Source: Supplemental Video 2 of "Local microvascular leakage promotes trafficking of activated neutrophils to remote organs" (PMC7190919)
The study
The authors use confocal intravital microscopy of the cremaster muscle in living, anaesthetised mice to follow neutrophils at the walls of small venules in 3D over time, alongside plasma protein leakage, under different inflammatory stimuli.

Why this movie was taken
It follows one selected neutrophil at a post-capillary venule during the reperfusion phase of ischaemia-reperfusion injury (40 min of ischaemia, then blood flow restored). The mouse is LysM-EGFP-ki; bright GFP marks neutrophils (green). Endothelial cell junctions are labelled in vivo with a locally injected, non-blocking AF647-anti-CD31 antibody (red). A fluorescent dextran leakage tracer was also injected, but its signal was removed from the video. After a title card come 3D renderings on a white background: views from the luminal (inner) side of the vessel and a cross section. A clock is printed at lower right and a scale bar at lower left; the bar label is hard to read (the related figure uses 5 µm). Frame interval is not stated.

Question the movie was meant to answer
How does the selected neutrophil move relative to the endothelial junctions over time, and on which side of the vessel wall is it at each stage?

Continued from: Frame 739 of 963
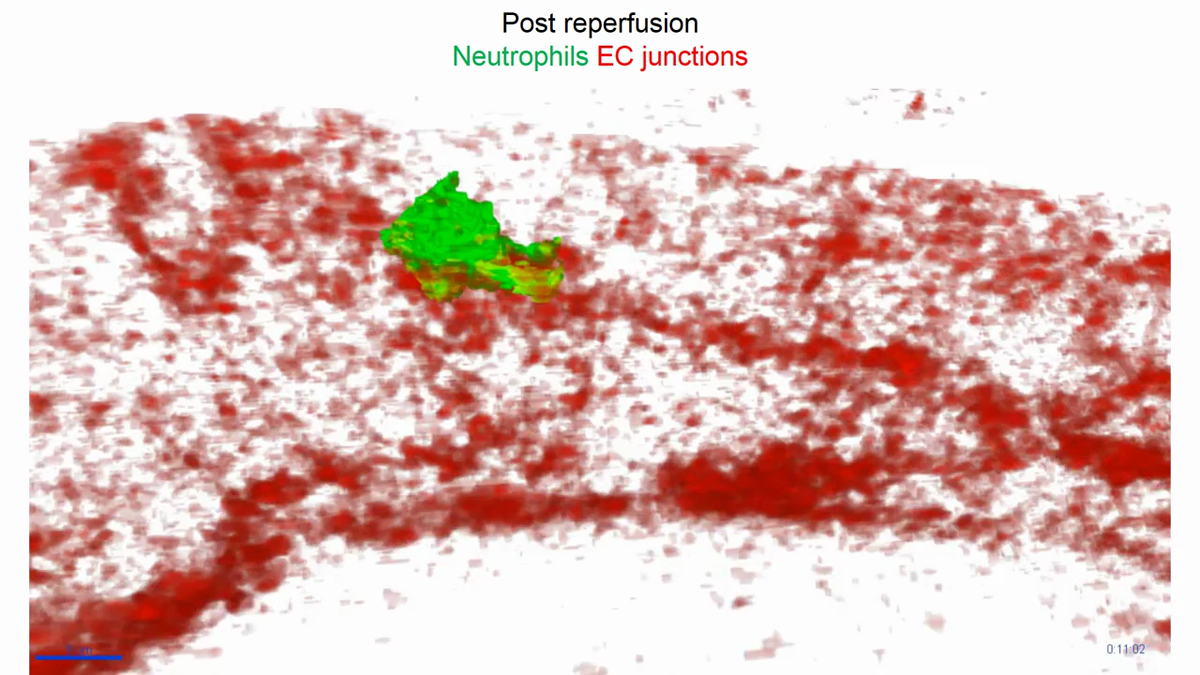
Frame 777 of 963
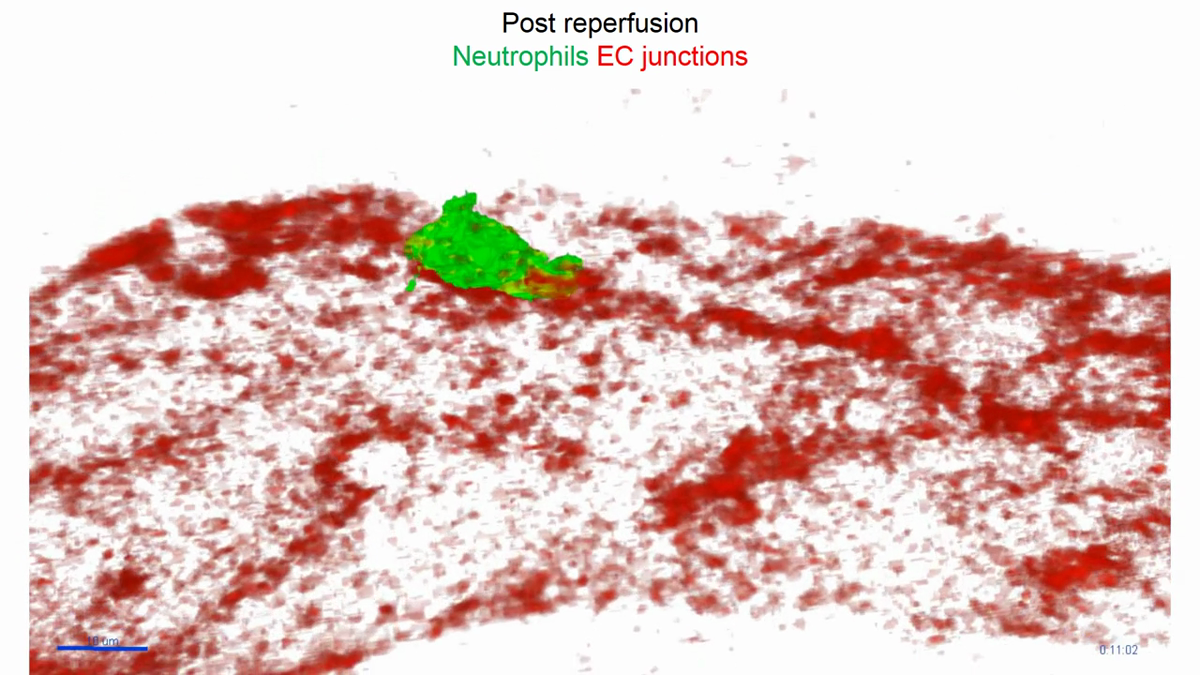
The neutrophil has probably not moved: the clock stays at 0:11:02 while cell and venule turn together, so its apparent flattening comes from the changing view. The turn gives a better look at a cell still in contact with the junction. Its CD31-mixed extension keeps its place at the end of the long endothelial border, fitting a rear not yet fully released, while the pointed body now stands near the wall's profile, its tip at the CD31 outline. That would suit a body lying on the outer face of the endothelium, but it is not yet a true edge-on section, so it leans abluminal without proving it.

A small GFP-positive speck appears beside the opposite end of the body. It may be the tip of a thin protrusion previously hidden, rather than a new outgrowth or shed fragment. The body still covers the pore region, so resealing remains unknown.

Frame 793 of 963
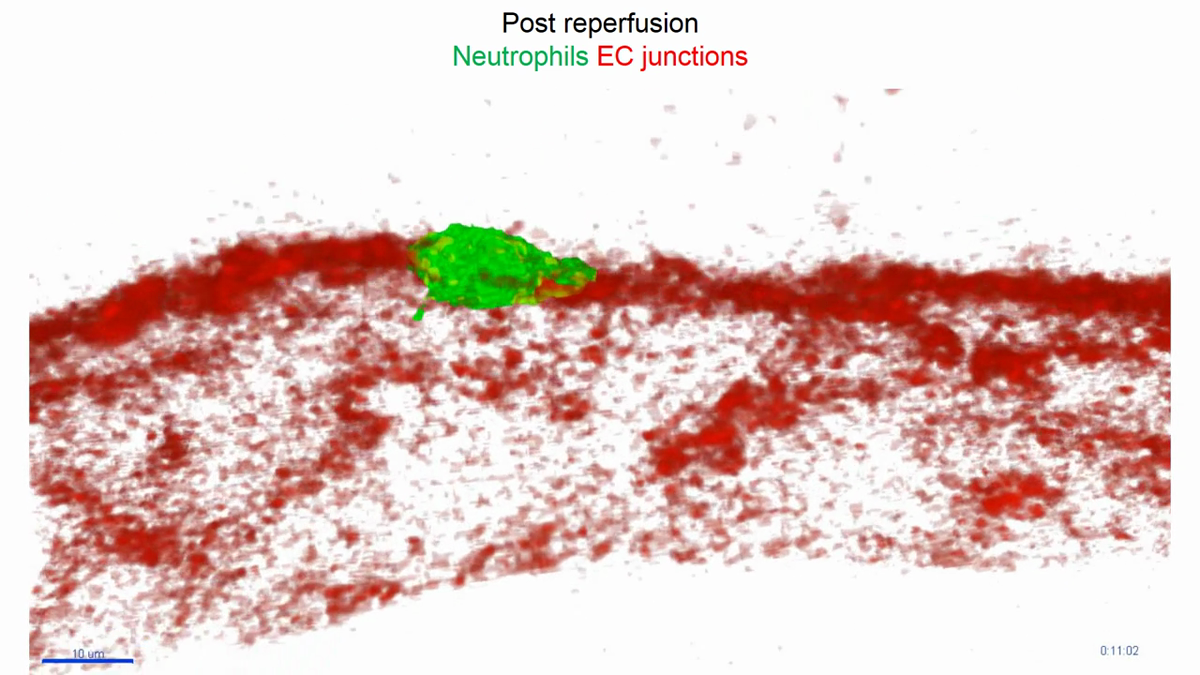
The neutrophil is held at the same moment, 0:11:02, but the turning view now places it in line with the vessel wall. As the endothelial borders stack into one dense CD31 band, the GFP-bright body sits within a break in that band and bulges slightly on both sides. Its CD31-mixed extension runs into the adjoining wall, supporting continued contact with the junction.

The pointed tip has merged into the rounded outline, so it mostly reflected viewing angle. The profile neither confirms nor overturns an abluminal body: the band is the edge of a curved wall seen in projection, several micrometres thick with optical blur, so a cell flattened just beneath the endothelium would look much like one still partly within it. The small GFP-positive speck is elongated toward the cell and projects on the side of the wall's inner expanse, probably luminal, and could be a last trailing process.

The CD31 loop farther along closes only because it is seen edge-on, not because a pore has resealed.

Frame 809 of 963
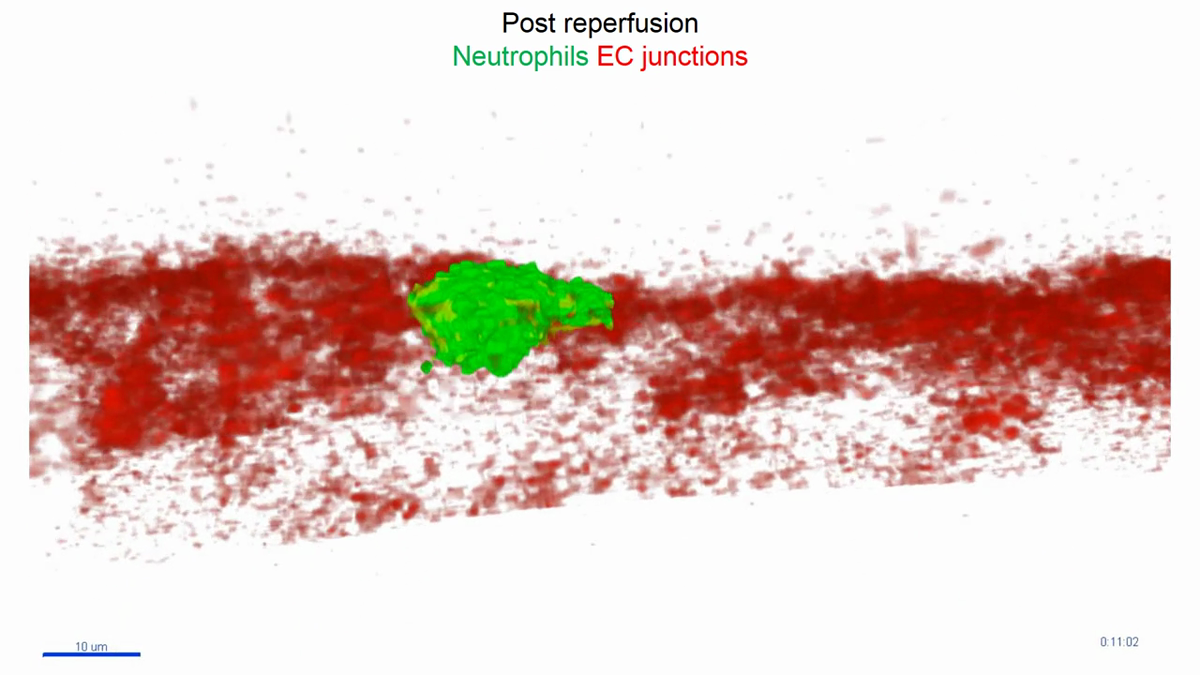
The neutrophil is still held at 0:11:02, so its fuller outline and the broadening CD31 band come from the continuing turn, not from spreading or junctional remodelling. The changed angle does add evidence about the crossing: the extension, mixed with CD31 in the luminal views, now shows almost cleanly, with mixed signal left mainly at its lower edge, and the main body also stands clear of the label. If the turn is carrying us round to the outer face of the venule, the junctional CD31 lies on the luminal side of the cell, as expected for a neutrophil that is mostly through and resting just outside the endothelium. The viewing side is unmarked and the cell is drawn as a solid surface, so this is a lean, not proof.

The bulge on both sides of the wall now looks weaker, because the band spreads into borders at different depths. The small speck swings close to the body's edge without crossing its face, so a luminal position is still possible.

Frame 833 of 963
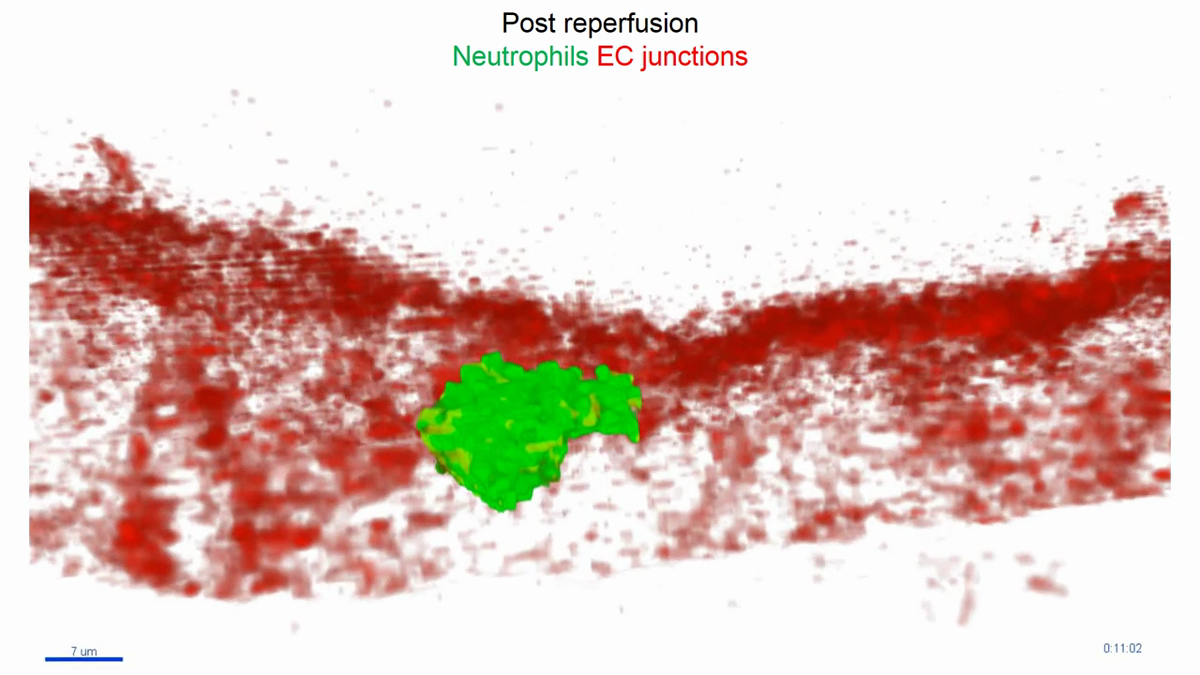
The neutrophil is still held at 0:11:02, so nothing here shows it migrating or its junctions resealing; the venule wall is turning from edge-on to face-on as the view closes in. The cell now stands in front of a broad CD31 sheet, with its extension still ending at a CD31-rich patch. Only scattered mixed patches mark its surface, about 14% of it, against roughly 40% when the same volume was seen from the lumen. The endothelial label therefore lies mainly on the other side of the cell, which places most of the body outside the endothelium, with the extension probably its trailing end at the junction. With that extension it spans roughly 20 µm, against 10–12 µm when compact, as expected of a neutrophil elongating along the vessel wall after crossing.

The small speck has slipped behind the body's edge, which would put it on the luminal side in this view, so it may be a trailing process. The body was partly unveiled in the luminal view too, because endothelial labelling is sparse away from borders, so the contrast between the two faces is stronger evidence than either view alone.

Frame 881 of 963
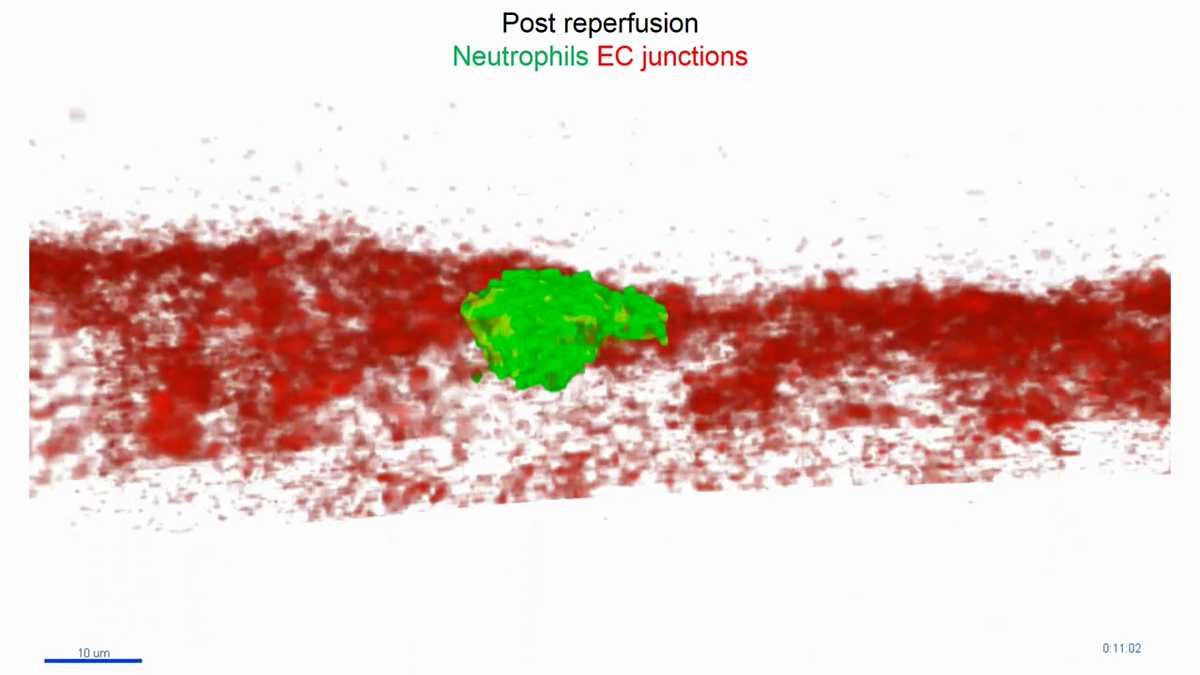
The neutrophil is still held at 0:11:02, so this interval shows no crawling, rear release or resealing. The venule wall turned a little further face-on, paused, and is now swinging back toward edge-on, and that swing accounts for the apparent flattening of the cell.

Through the whole swing the body stays free of any CD31 veil, while the endothelial labelling slides behind it and the cell comes to lie near the wall's outline. It therefore lies on the face of the endothelium turned toward us; if that is the outer face, as seems likely, the neutrophil is mostly abluminal. Its extension still ends against CD31-rich border, as a rear tethered at the junction would. The small speck disappeared behind the body and has returned at its edge, so it lies deeper, compatible with a last process toward the lumen.

The pale area beside the cell could be a junction-poor endothelial surface as easily as a pore, so closure remains unjudged.

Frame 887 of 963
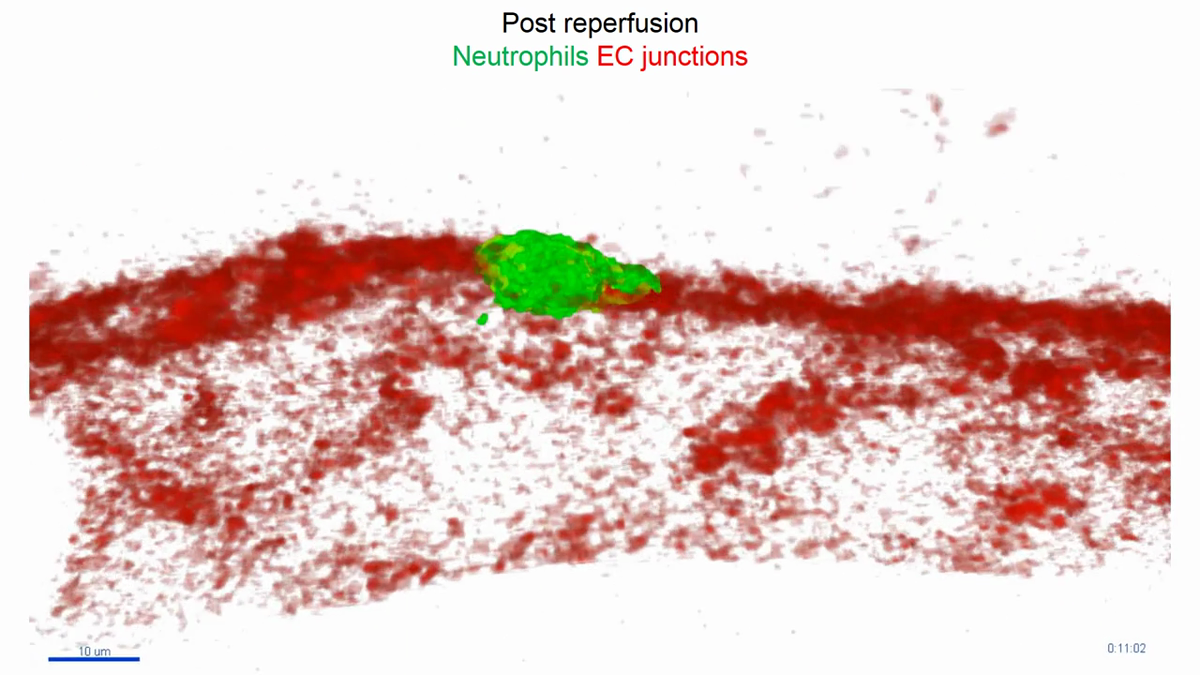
The neutrophil is still held at 0:11:02; its flattening and the thinning CD31 band come from the wall turning toward a true profile. In this better side view it lies within the line of the endothelium, filling a break in the CD31 band. It is about 20 µm long including the extension but only about 9–10 µm deep, which fits a cell flattened along the wall, perhaps confined between endothelium and the pericyte–basement membrane layer. Neither of those outer structures is labelled.

The body extends past the band on both the tissue side and the inner side, so the profile alone would allow a cell still partly within the wall. The band is the edge of a curved wall in projection, however, and does not outweigh the contrast between the two faces, which favours a body mostly beneath the endothelium. The extension stays against the CD31-rich border, as a rear still engaged with the junction would. The small GFP-positive speck now separates from the body toward the probable lumen, strengthening the case for a last trailing process, although a detached fragment or projection remains possible. With the cell filling the break, closure of the pore cannot be judged.

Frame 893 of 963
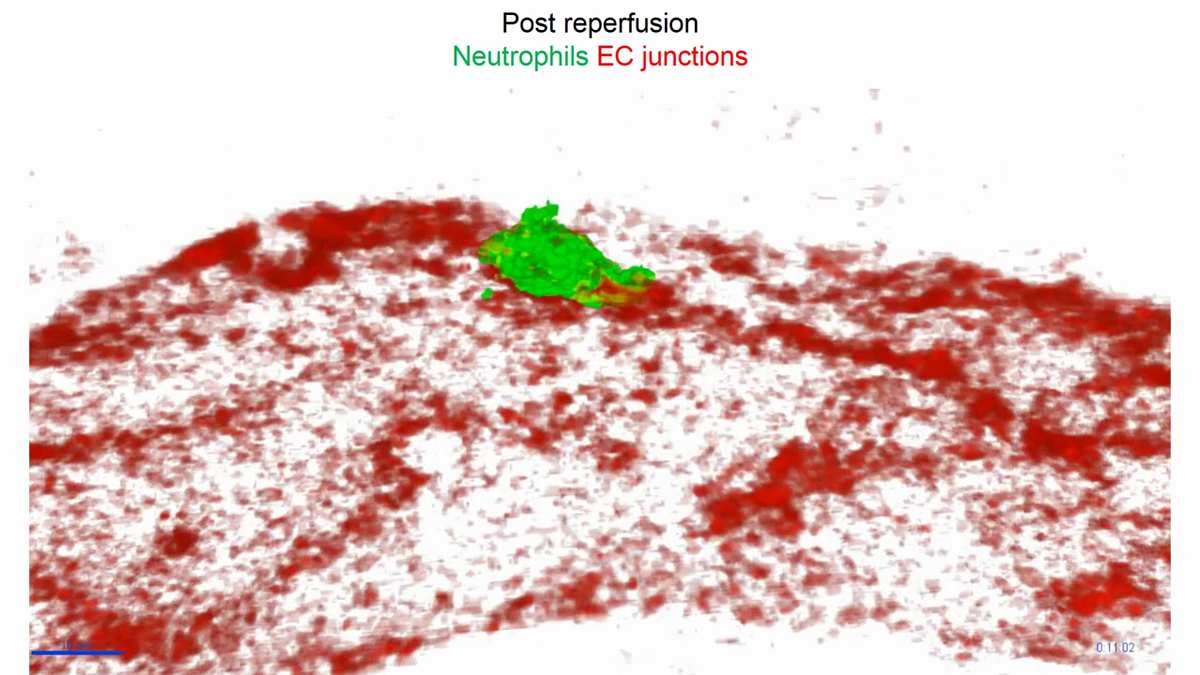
The neutrophil is still held at 0:11:02, with no sign of migration, rear release or resealing: the wall is turning past profile, probably back toward its luminal face. As it turns, mixed GFP–CD31 signal increases over the lower edge and the extension, while most of the body stays unveiled. If this is the luminal side, junctional CD31 lies over the extension, which fits a rear at or just beneath the endothelial border while the rest of the cell spreads beyond it. The pointed end reappears and projects slightly past the wall's outline, compatible with a front on the tissue side, although wall curvature could produce the same projection.

The dense CD31 band now separates into distinct borders, one running away from the extension, so the "break" I described at profile was partly several junctions stacked together and cannot be equated with the pore. The speck stays beside the body, its origin still uncertain.

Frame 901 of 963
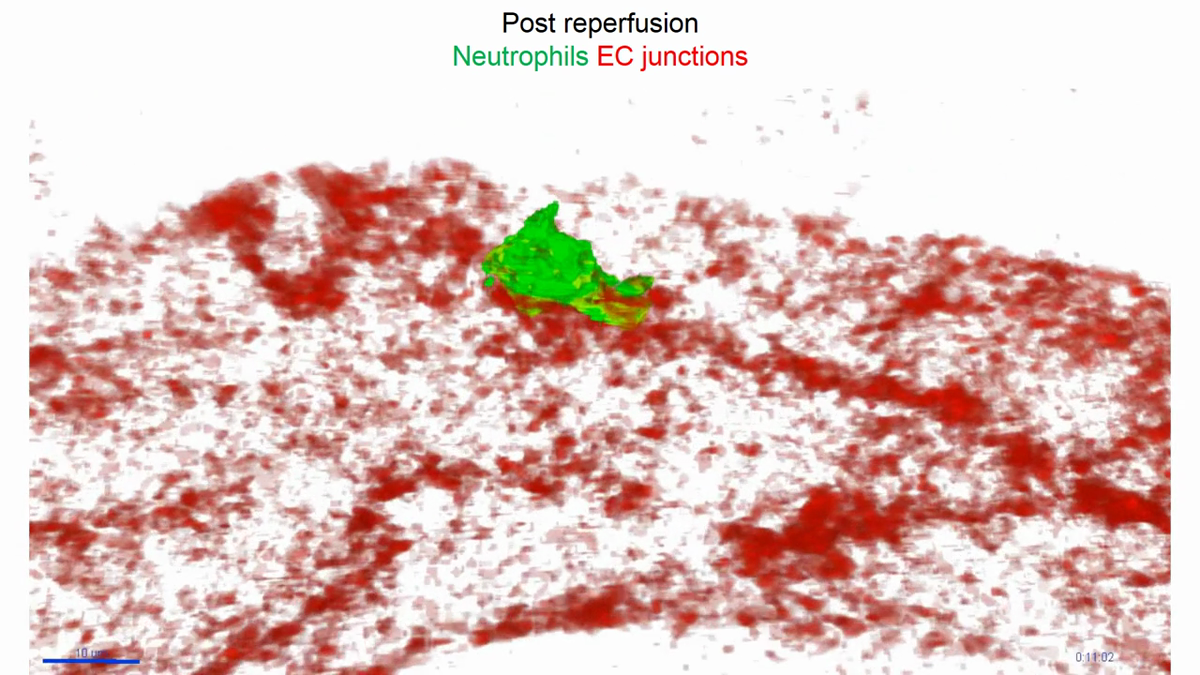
The neutrophil is still held at 0:11:02, so its taller, pointed outline and the spreading CD31 borders come from the wall turning further toward what is probably its luminal face. From this side, CD31 signal mixes with or crosses the lower edge and the extension, while most of the body stays unveiled. This fits a cell whose rear is still engaged with the junction and whose bulk has spread away from it, since the extension again meets the end of the long endothelial border. Sparse junctional labelling over the endothelial cell body would explain why the rest is not veiled.

The pointed end now falls inside the wall's outline, so its earlier projection past that edge was at least partly an effect of curvature and angle, and is weak evidence for a front in the tissue. The small GFP-positive speck comes back against the body's edge, closely associated with it but still of uncertain origin. The cell covers the crossing site, so resealing cannot be judged.

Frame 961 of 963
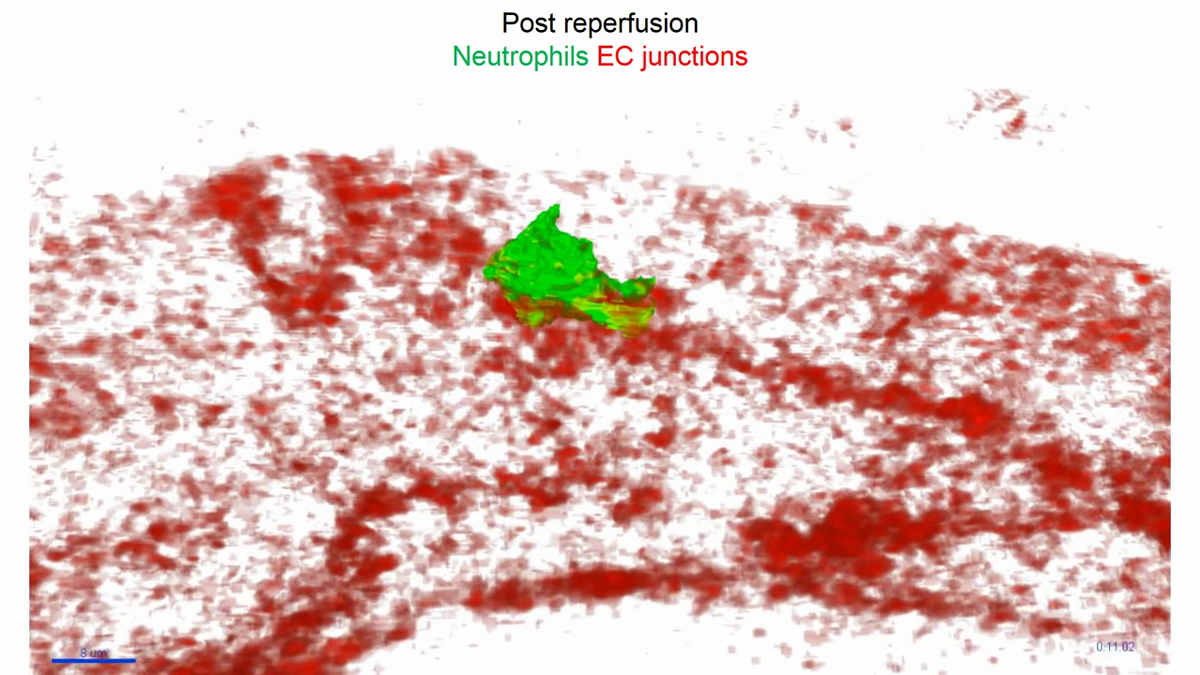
The neutrophil is still held at 0:11:02, with no further migration, rear release or resealing; the wall only finishes turning toward its probable luminal face and then rocks slightly. The small GFP-positive speck now merges with the body's edge, which favours a short process over a shed fragment, though overlap could look the same. The extension keeps CD31-mixed signal along its lower edge where it meets the long border, so the rear is probably still at the junction. The same held cell spans about 16–17 µm by the bar here and 20–21 µm in the turned views, so its length depends on viewing angle and perspective and is best given as that range.

Over roughly nine minutes, the neutrophil rounded up at a border, passed through a CD31-poor pore as a dumbbell, and lost its luminal remnant without visibly returning; the crossing itself, from first lobe to loss of the remnant, took about five of those minutes. That supports a one-way, largely completed paracellular crossing, matching "normal TEM". Full detachment and pore closure were not shown, and the mechanical drivers remain inferred.

